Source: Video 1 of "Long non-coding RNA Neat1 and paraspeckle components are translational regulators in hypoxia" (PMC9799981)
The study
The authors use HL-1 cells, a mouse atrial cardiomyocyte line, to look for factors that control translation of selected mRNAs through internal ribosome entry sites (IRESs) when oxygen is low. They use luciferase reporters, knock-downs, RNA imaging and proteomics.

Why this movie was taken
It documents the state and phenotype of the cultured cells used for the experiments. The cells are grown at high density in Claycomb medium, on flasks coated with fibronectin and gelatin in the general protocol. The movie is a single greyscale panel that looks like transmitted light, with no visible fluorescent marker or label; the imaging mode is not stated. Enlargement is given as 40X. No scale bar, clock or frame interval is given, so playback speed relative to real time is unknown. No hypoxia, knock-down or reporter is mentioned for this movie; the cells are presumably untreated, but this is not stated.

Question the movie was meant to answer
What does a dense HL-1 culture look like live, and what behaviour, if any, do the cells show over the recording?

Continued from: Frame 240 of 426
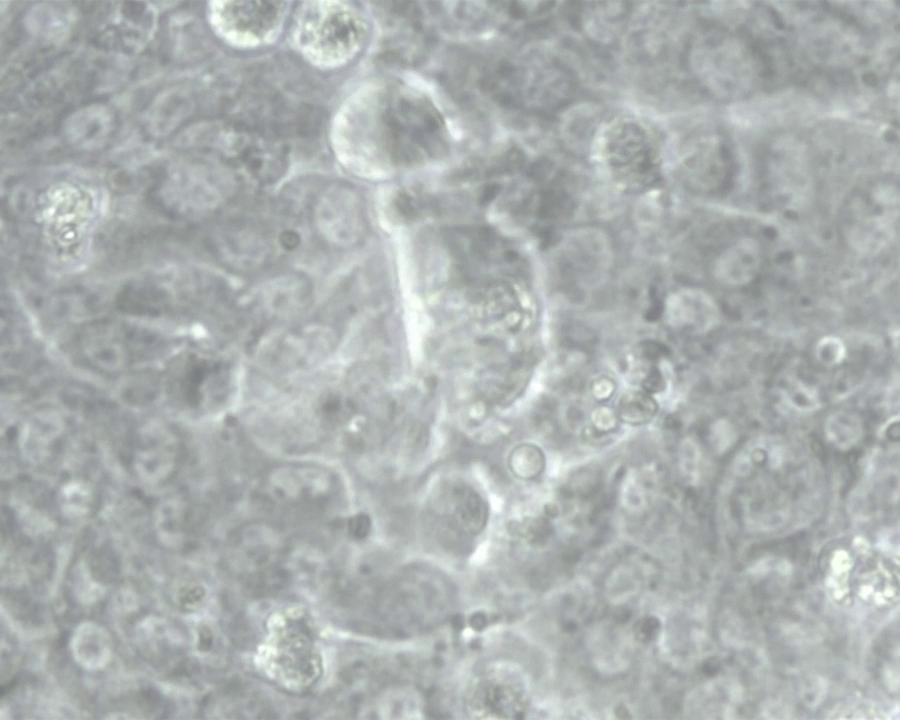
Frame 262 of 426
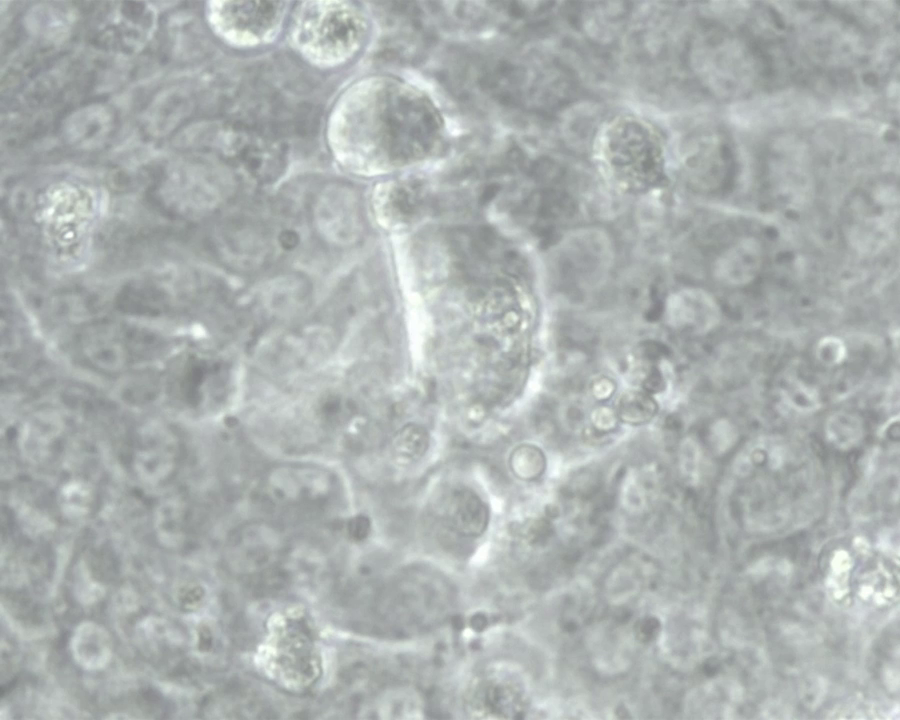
The central patch completes its contraction and relaxes, so this beat has the same pull and return as the earlier ones. It stays pulled through frame 246, has let go by frame 247 and rests from about frame 254 on, after a slight final settling. Probably calcium is being cleared back into the sarcoplasmic reticulum and out of the cell, cross-bridges detach, and stretched attachments and cytoskeleton restore the resting shape.

The large rounded cell and the granular cell to its side move clearly apart again, reversing their convergence. The small body under the rounded cell and the granular body beyond the ridge-bounded cell's opposite end move outward and regain their outlines together by frame 247. Both ends of that cell therefore belong to one mechanical unit, though which cells generate the force remains unclear. Cells around the patch return as well, so this unit pulls on its neighbours through cell contacts or the matrix. Nuclei far away hardly move, so the sheet as a whole does not shorten. A faint contrast step near frame 251 reaches distant cells too and is a video refresh, not a beat.

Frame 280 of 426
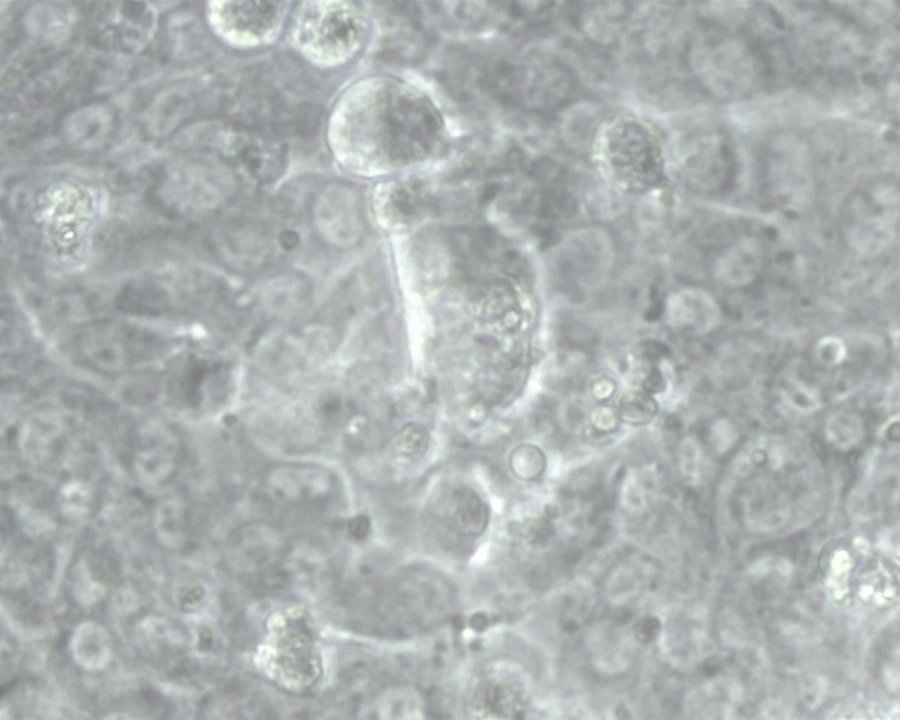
The central patch completes another full beat on the same schedule. It is at rest through frame 273, pulled from 274 through 279 and nearly back at 280. This comes about 34 frames after the previous pull, like the earlier spacings. Probably a pacemaker-like cell again reached threshold, its calcium pulse engaged the myofibrils, and reuptake then let the patch recoil.

Measured over the last five beats, the rounded and granular cells approach each other by nearly 2% of their separation, and the two ends of the ridge-bounded cell by about 2%. Such small, repeatable shortening fits a similar calcium release on each beat against stiff attachments, with no lasting change of shape. The tissue around the patch is pulled inward by amounts that fall with distance; motion is measurable over roughly 40% of the view. The smooth sphere beside the patch is drawn inward slightly while staying sharp, and the clustered vesicles beyond it hardly move, so a focus shift is unlikely. Several cells probably contract together, while those farther out seem to be stretched passively.

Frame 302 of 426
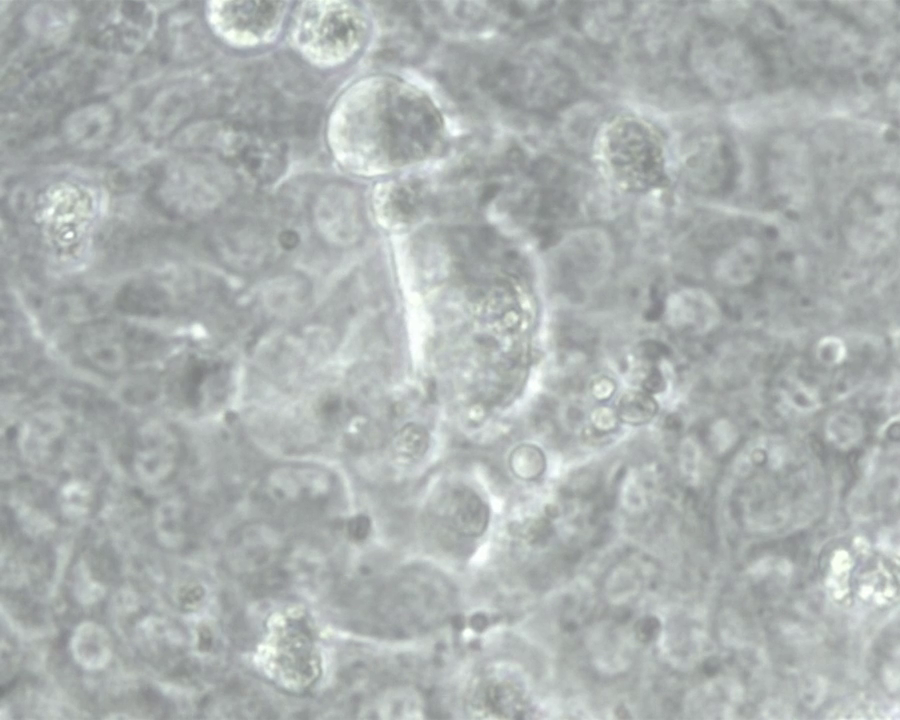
The central patch rests for nearly all of this interval, as its rhythm predicts, since the last pull came at frame 274 and the next is due at about frames 307 to 308. The large rounded cell settles outward by a last small part of its stroke by frame 287, a short tail of relaxation. After that it, the granular body beneath it, the vesicle cluster and the granular body beyond the ridge-bounded cell's opposite end hold their resting positions. A twitch like the earlier ones would have been caught. No extra beat has therefore broken in, which favours a single regular pacemaker over irregular firing.

Underneath, cytosolic calcium is probably low, the sarcoplasmic reticulum is refilled and membrane channels are recovering while a pacemaker-like cell drifts back toward threshold, none of which transmitted light can show. The patch does not creep or lose its resting shape, so its attachments seem to withstand repeated pulling. The surrounding sheet is equally still.

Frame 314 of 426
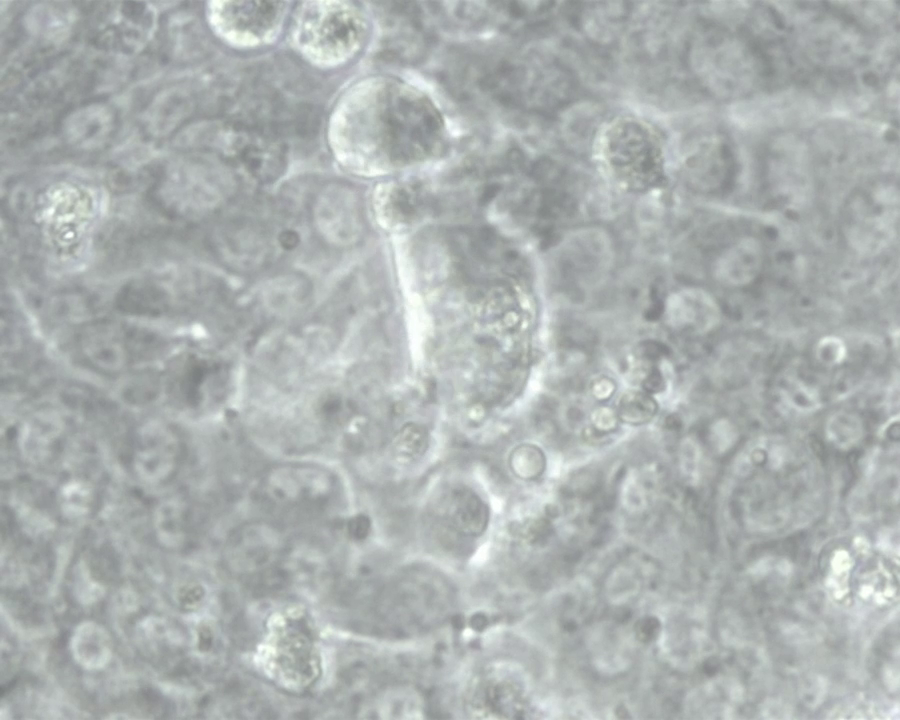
The central patch beats again within the predicted window, so its rhythm has now correctly forecast both a rest and a contraction. It is relaxed until frame 306, pulled from 307 through 313 and mostly back at 314. The six intervals since frame 107 average about 33 frames, which fits one pacemaker-like source firing steadily, though without a known frame rate this gives no beats per minute.

The large rounded cell and the granular cell to its side again draw together, then part. The small body beneath the rounded cell and the granular body beyond the ridge-bounded cell's opposite end lose and regain their outlines. At frame 314 the far end is nearly at rest while the rounded cell keeps about a quarter of its displacement, so relaxation there is still finishing. If the camera reads its image row by row, this difference need not mean that one end relaxes later. Probably a calcium pulse engages the myofibrils, then reuptake lets stretched attachments restore the resting shape. The smooth sphere is again drawn slightly inward, while nuclei far from the patch scarcely move.

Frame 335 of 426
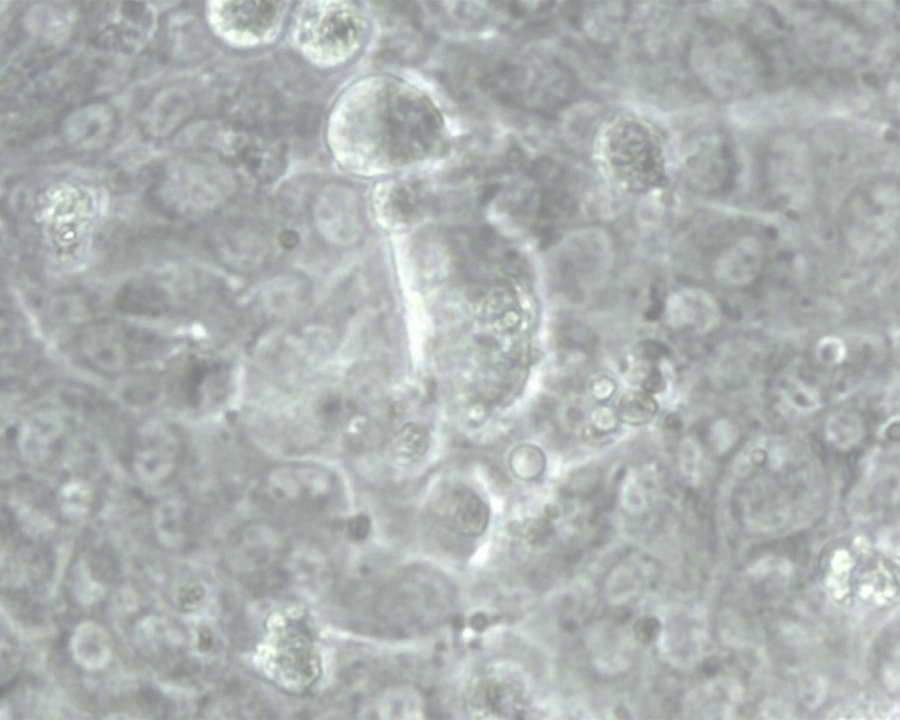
The central patch finishes relaxing and then rests, as its rhythm predicts: the last pull began at frame 307, so at 33 to 34 frames per cycle the next is due at about frames 340 to 341. The large rounded cell still carries about a quarter of its displacement through frame 319 and slips back at 320; the granular cell to its side moves outward at the same time. From then on the rounded cell, the small granular body beneath it, the vesicle cluster and the granular body beyond the ridge-bounded cell's opposite end hold their resting positions. The patch has recoiled fully, with no extra beat.

Underneath, this is probably diastole again: cytosolic calcium low, cross-bridges mostly detached, the sarcoplasmic reticulum reloaded, and a pacemaker-like cell depolarising toward threshold. None of this is visible in transmitted light. The surrounding sheet is equally still, so no second group of cells contracts on a different schedule while this patch rests, at least not strongly enough to see.

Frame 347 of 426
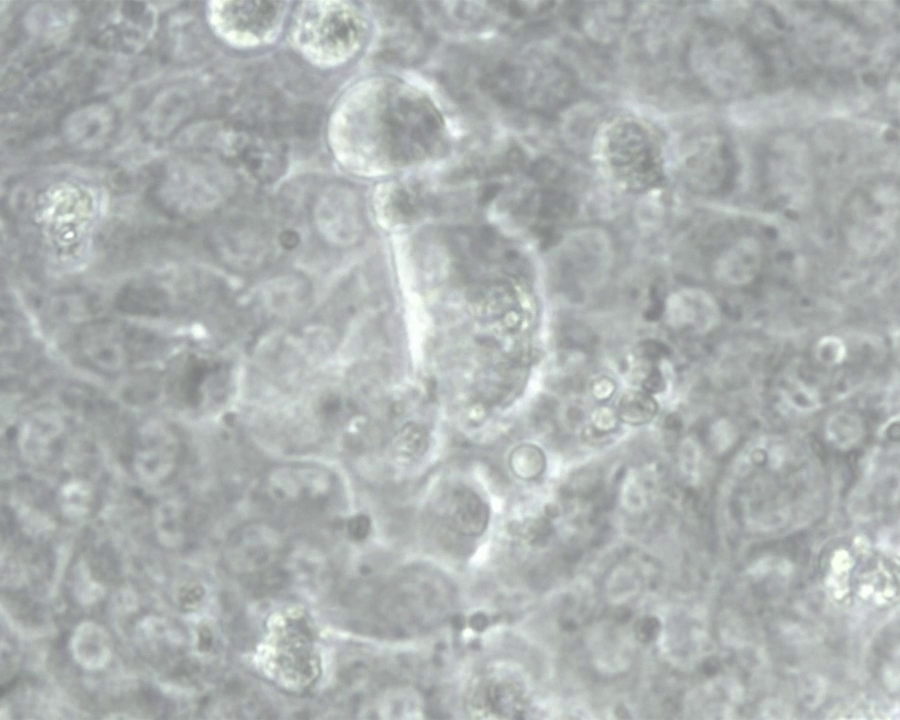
The central patch contracts again within the predicted window, so steady pacing has survived another test. It is relaxed until frame 339 and pulled from 340. At frame 347 the tissue beyond the ridge-bounded cell's far end is nearly back, but the large rounded cell and the granular cell to its side are still about half displaced, so relaxation is incomplete. The seven cycles since frame 107 average about 33 frames. A pacemaker-like cell probably fired again, its calcium pulse engaged the myofibrils, and the patch is now being released as calcium is cleared.

The rounded and granular cells again approach each other, visibly though less than in the best-captured beats. The camera now catches their pull in two successive images, on its rise and its fall, so the smaller peak does not show a weaker beat. The small body, the granular body beyond the far end and the lower vesicles lose detail together. The different state of the two ends follows image rows across the whole patch, so camera readout probably explains it better than slow conduction.

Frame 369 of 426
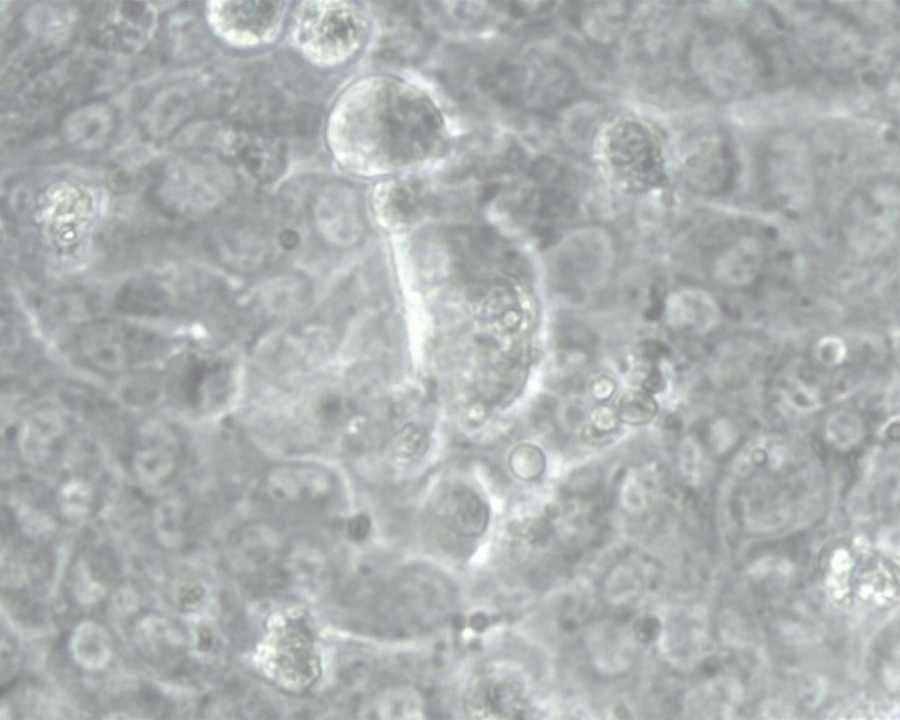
The central patch completes its relaxation and then rests, as its rhythm predicts: the last pull began at frame 340, so the next is due at about frame 374. The large rounded cell and the granular cell to its side stay about half displaced through frame 353, then move clearly apart at 354, and the small body beneath the rounded cell regains its outline. From about frame 360 nothing in the patch moves. No extra beat appears.

This is the second half of the same twitch, in which remaining cross-bridges probably detach and stretched attachments recoil. The far end was already nearly back before the interval began, so the two ends are again caught at different stages. Texture continues to sharpen a little after the outlines stop moving, which is probably the video restoring detail in a still scene, so displacement is the safer guide to duration. Underneath, cytosolic calcium is probably low while a pacemaker-like cell drifts toward threshold. The surrounding sheet is also still.

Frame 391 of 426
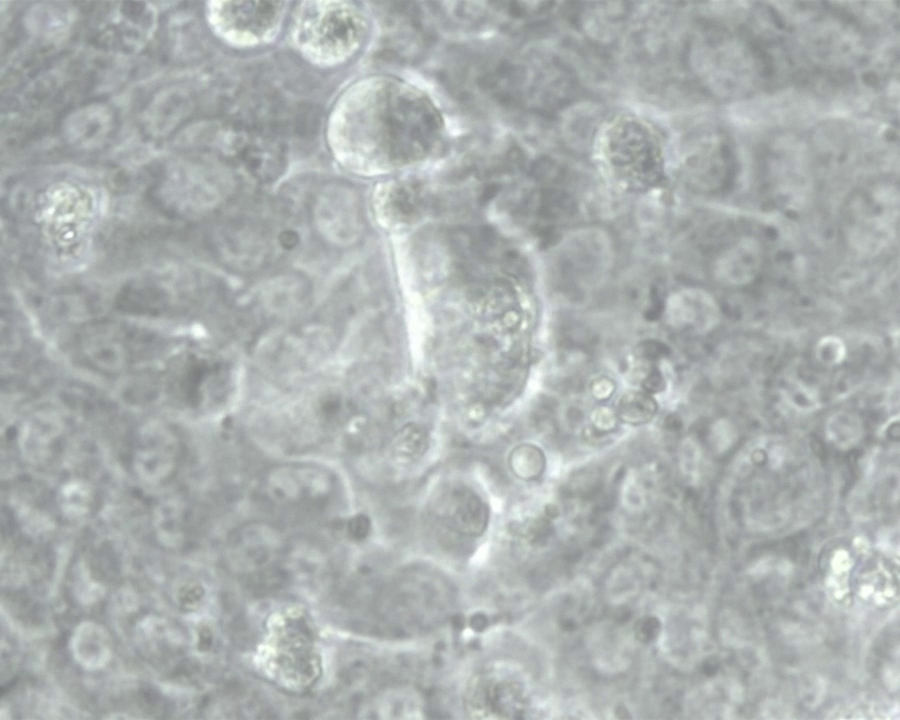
The central patch beats once more on schedule. It is at rest through frame 373. At frame 374 the tissue beyond the ridge-bounded cell's far end is strongly drawn inward, the granular body there and the lower vesicles soften, and the large rounded cell has only begun to move. At frame 380 the rounded cell and the granular cell to its side are clearly pulled toward each other while the far end is already returning. By frame 387 all are back. The onset comes about 34 frames after the last, as steady pacing would predict.

Probably a brief calcium pulse again engaged the myofibrils before reuptake let them go. The rounded cell's peak is lower than in the best-captured beats, but the twitch is spread over two camera images, so force cannot be compared with earlier beats. The end-to-end order follows image rows, so it may reflect camera readout rather than a travelling contraction. By frame 391 the patch has its usual resting shape, and nuclei far away have scarcely moved.

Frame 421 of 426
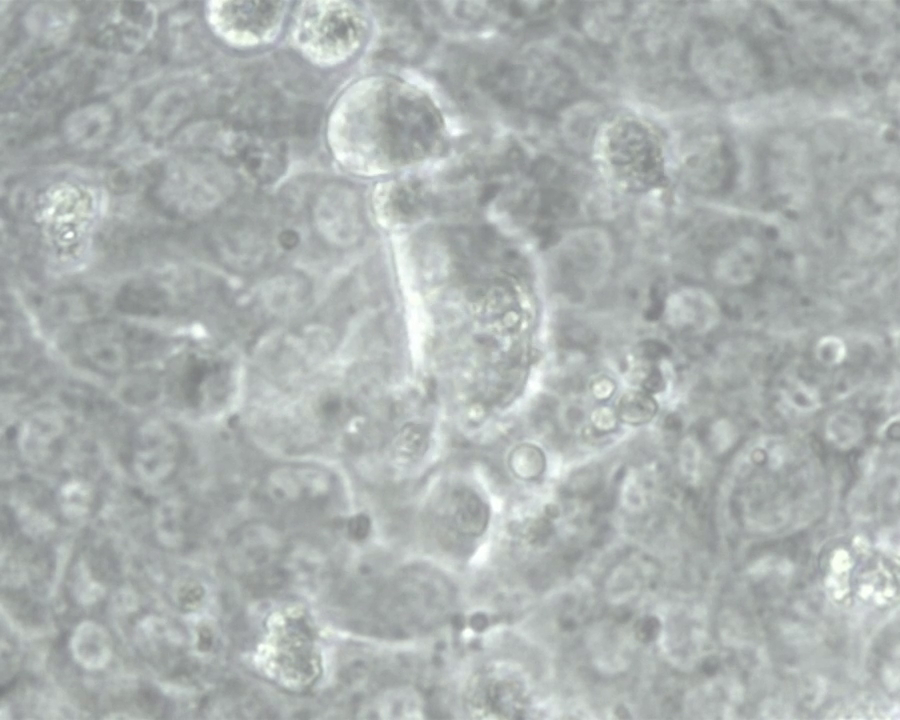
The central patch beats once more, on its usual schedule. It rests through frame 406. At frame 407 the tissue beyond the ridge-bounded cell's far end draws inward and its granular body softens. At frame 414 the large rounded cell and the granular cell to its side are drawn together and the small body beneath the rounded cell loses outline. By frame 420 all have recovered. The same sequence, far end first and rounded cell one camera image later, was seen at frames 374 and 380.

The far-end onset comes 33 frames after the last and the rounded-cell pull 34, so there is no sign of slowing. The rounded cell's cycles since frame 107 still average about 34 frames. A pacemaker-like cell probably reached threshold again, its calcium pulse engaged the myofibrils, and reuptake let the patch recoil.

Nuclei far from the patch remain nearly in place. The culture thus contains spontaneously beating cells whose shortening is centred on this patch and pulls on the tissue around it.

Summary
The culture is a dense sheet of HL-1 atrial cells in which a central patch, around a ridge-bounded cell, contracts rhythmically and pulls on the tissue around it. Thirteen beats are visible. The first is already under way at frame 1 and released by frame 14. The patch is pulled again from about frames 34, 67–74, 100–107, 140, 174, 207, 240, 274, 307, 340, 374–380 and 407–414, about 34 frames apart, with no missed or extra beat. The contracted phase takes roughly a fifth of each cycle, and the patch then returns to almost the same resting shape. At the peak, the large rounded cell and the granular cell to its side approach by nearly 2% of their separation, and the two ends of the ridge-bounded cell by about 2%. Motion is measurable over about 40% of the view but falls steeply away from the patch.

The probable mechanism, known from other cardiomyocyte work, is that a pacemaker-like cell reaches threshold, calcium released from the sarcoplasmic reticulum engages myofibrils, and reuptake lets stretched attachments recoil. The movie shows only the mechanical result. The sheet does not migrate, divide or detach visibly, and the rounded, granular cells on it keep their shape.

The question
The culture looks like a nearly continuous layer of close-packed cells with nucleoli in their nuclei, plus scattered rounded cells and debris. Its main behaviour is spontaneous, rhythmic, regional contraction. The movie answers the question well for appearance and for beating. The best evidence is the opposed displacement and return of the rounded and granular cells at frames 140–147, 174–180, 207–214, 240–247 and 274–280; frames 127, 194, 227 and 260 show rest. It does not give beats per minute, since the time base is unknown. Each camera image is held for six or seven frames, leaving about five images per beat, so beat shape is coarse, apparent differences in strength come from sampling, and a much faster beat that only appears slow is not strictly excluded. The movie cannot show how much of the culture beats outside this view or how far excitation spreads.

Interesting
First, beating is centred on one patch of a confluent sheet. Cells around it move inward, but much of that is probably passive stretch. In other work the parent HL-1 line is functionally mixed [PMC3938655], and in dense, layered cultures contracting clusters lacked detectable HCN pacemaker channels although HCN4-rich clusters often lay nearby [PMC4490601]. The pacing cell may therefore lie outside the patch. I am sure of the regional motion, not its cause. Calcium or voltage imaging, followed by staining for HCN4, connexin 43 and α-actinin in the same field, would separate these.

Second, the far end of the patch appears to contract before the rounded cell, by nearly half a camera image. The delay follows image rows across the whole field and does not vary along them, so row-by-row camera readout is the likeliest cause, though a real wave in that direction is possible. Turning the dish by 90° or filming with a global shutter would decide.

Third, a small dark granule beside the patch drifts slowly toward a cell junction and turns back near frame 320, while its surroundings stay almost fixed. It starts irregular and later looks rounder, with a smaller spot left behind. It could be an organelle moved along the cytoskeleton, or a particle on the surface. The motion is clear; its nature is uncertain. Lysosome and membrane dyes, with nocodazole, would test this.

Fourth, rounded granular cells persist on the sheet, and the large rounded cell moves with the beat. It may be carried by the contracting tissue, or contracting itself (less certain). Viability dyes and calcium imaging would show whether it is alive and excited.

